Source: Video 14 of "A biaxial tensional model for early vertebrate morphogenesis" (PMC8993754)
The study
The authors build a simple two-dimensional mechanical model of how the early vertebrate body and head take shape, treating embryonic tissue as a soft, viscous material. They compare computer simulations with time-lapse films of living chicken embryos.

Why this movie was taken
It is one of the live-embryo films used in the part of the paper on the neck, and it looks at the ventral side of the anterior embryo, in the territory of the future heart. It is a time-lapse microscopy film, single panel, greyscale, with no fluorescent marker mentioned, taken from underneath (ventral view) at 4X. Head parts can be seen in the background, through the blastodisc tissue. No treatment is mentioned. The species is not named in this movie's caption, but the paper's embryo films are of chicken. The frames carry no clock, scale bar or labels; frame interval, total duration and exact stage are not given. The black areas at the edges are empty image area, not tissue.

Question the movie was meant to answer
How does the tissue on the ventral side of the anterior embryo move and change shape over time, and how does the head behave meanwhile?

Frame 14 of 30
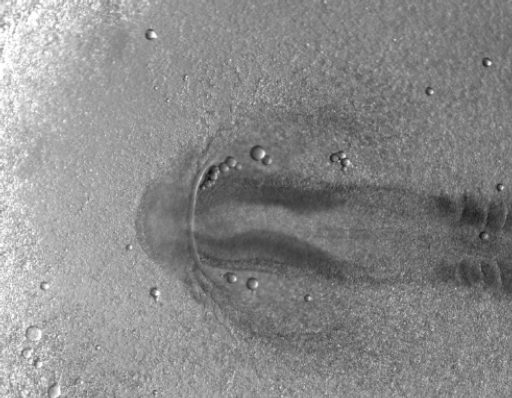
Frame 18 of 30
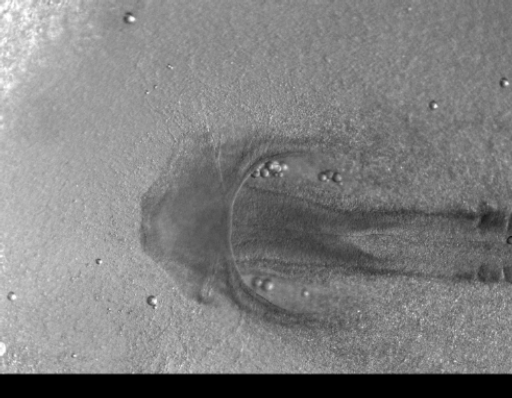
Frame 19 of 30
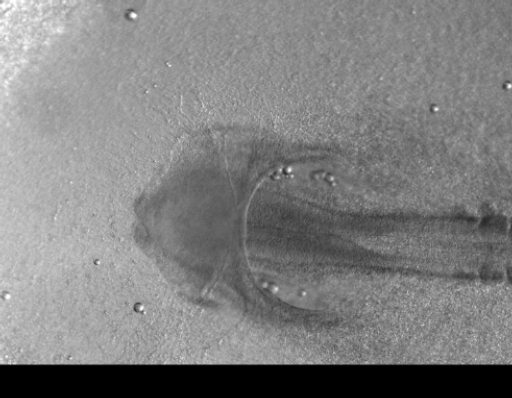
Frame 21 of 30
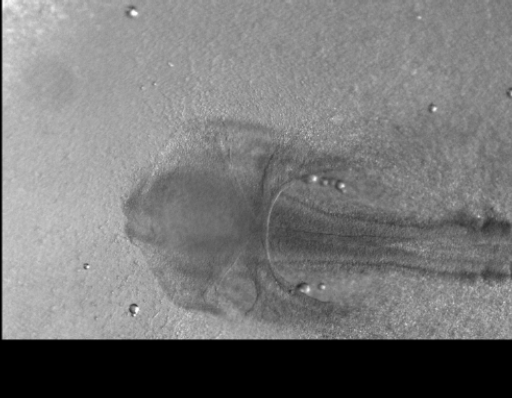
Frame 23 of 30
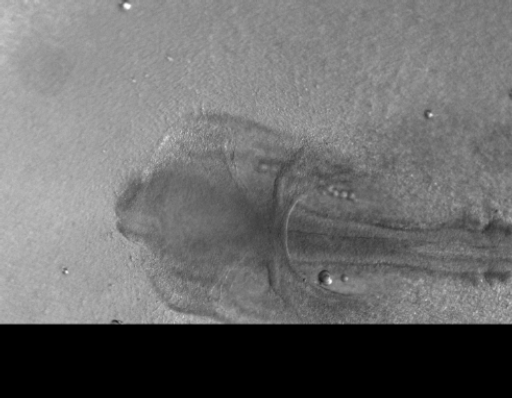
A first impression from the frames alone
Foregut pocket lengthens in a sudden burst, as if a constraint gave way. Seen: the distance from rim to head tip grows slowly up to frame 17. It then makes its largest step between frames 18 and 19, clearly larger than the nearly even steps that follow. In that step the rim jumps tailward, the head tip turns from slight recession to advance, wrinkles ahead of the rim become prominent, and the large body beside the head jumps forward and outward. A small body farther ahead of the head moves only its usual amount, which argues against a simple missed time interval. Inference: tissue attached at the head's sides may have slipped or detached, releasing stored strain (stick-slip) instead of flowing like a purely viscous sheet. Refocusing or a rolling body could contribute.

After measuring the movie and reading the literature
One uneven head step; a snap is untested
In one film of one chick embryo seen from below, the distance from the gut-pocket rim to the head tip takes one step about 7 pixels larger than those after it; the step is real, but whether tissue gave way, or the head merely tilted and showed a new front edge, was not tested and cannot be told from this film.

What could not be tested comes first. The film has no timestamps, depth information or second embryo in the same view, and nobody cut the tissue. The cause of the step is therefore open.

As the chick head forms, a crescent rim beneath it, the foregut entrance, moves tailward while the head grows forward. The first reader saw a burst between frames 18 and 19 and proposed that a constraint gave way.

The step is there: one event in one embryo. Across 96 ways of drawing the head tip, 18-19 is the largest step in 87. The median is 22 px, and the excess over the next four steps is 7.2 px. These variants share pixels, so they test the ruler and not the biology.

The rim is not what jumps. It moves 7, 9, 15, 15, 11, 11 px over the steps from 15-16 to 20-21, so it speeds up one step earlier. The rest comes from the tip, which turns from retreat to advance. In that interval its outline changes from a flat front to two lobes, so the same tissue may not be measured before and after. That is inference.

Other things also change. A ball beside the head moves 13 px, and a yolk cluster behind the rim moves about 7 px headward and partly blurs. The far bead and rim stay sharp, so the blur is local. These signs speak against a pure drawing error and fit local three-dimensional movement, a jolt to loose yolk, or a release. The tissue field below the head keeps its usual step, but a few poor matches beside the ball do not. The wrinkles were already visible at frame 14.

A longer interval is unlikely: separations of far markers do not peak at this step. It is not excluded.

Of four other movies opened, one shows rim and head front. Its 39 tracked steps contain no isolated spike, which counts against a general stick-slip step, though stage and interval may differ. Three do not show the rim.

The source paper describes this film as purse-string contraction flexing the head. Figures 6, 9a, 10 and 11 do not plot it. Contraction of the portal endoderm in chick is known.

Conclusion: rim retreat and head folding are known; this embryo shows one uneven step in them. Ordinary three-dimensional folding is my best guess (0.55). Side release (0.12), a briefly held head front (0.15), interval or handling (0.13) and refocus (0.05) remain. Stick-slip is untested.

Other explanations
1. Slip or release of a side attachment (first reader), about 0.12. For: several features change in one step; far markers do not. Against: the rim speeds up first; wrinkles persist; regional texture below the head keeps its -4 px step. Some patches near the ball gave +6 to +7, -4 to -7 px, low-scoring and probably containing the ball, so sheet recoil is not excluded there.
2. Head front briefly held by overlying membrane, then free, about 0.15. For: flat front at 18, reversal at 19. Against: tilt gives the same outline; 0 of 39 spikes in Video 15.
3. Longer interval, jolt or handling, about 0.13. For: no timestamps; two loose yolk bodies shift together; the bead-to-bead vertical separation changes 6.4 px at 18-19 against 3.2 before and 0.0 after. Against: that separation changed 6.6 and 11.0 px at 15-17, and total far-marker separations do not peak at 18-19.
4. Global refocus, about 0.05. Against: a check.

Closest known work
Nearest: PMC8993754 (opened, source): same film, same rim contraction and head flexure. Left as new: one uneven step in the rim-to-tip distance of this one embryo.
PMC5715676 (opened, passages): in chick, endoderm shortening by cytoskeletal contraction at the anterior intestinal portal helps bring the heart fields to the midline; same rim, no head-tip step.
PMC10973335 (opened, passages): same author; head flexure treated as visco-elastic, and head rotation under electrical stimulation at a later stage.
PMC10241863 (opened, passages): raised vitelline-membrane tension resists convergence of the posterior body and can cause rupture; a different region and an imposed restraint.
PMC5007377 (not opened; abstract only): portal endoderm as heart organizer.

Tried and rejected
Changed from my first version: 'artefact' is withdrawn, because the step survives 87 of 96 tip definitions and I did not show that it is an outline effect; 'not supported' becomes 'cannot tell'; the assumed 3 px tip error is replaced by the measured spread.
Measurements against my reading: head-region texture -7 px at 18-19, not reproduced with larger templates, mostly 0 to +2 with near-equal second peaks, so unusable either way; patches near the ball +6 to +7 px; yolk cluster -7.5 px, checked by eye; upper-left bead dy -3.5 and upper-right bead dy +3.0 in this step.
Against the step itself: 9 of 96 tip definitions put the maximum elsewhere, mainly at 21-22.
Dropped: upper-left phase correlation (glare); off-midline rim curvature (jumps between folds); lower ball pair (track switches near frame 20). A check failed and was rerun as a check. Literature searches covered open papers only; two aimed at foregut mechanics found no direct match.

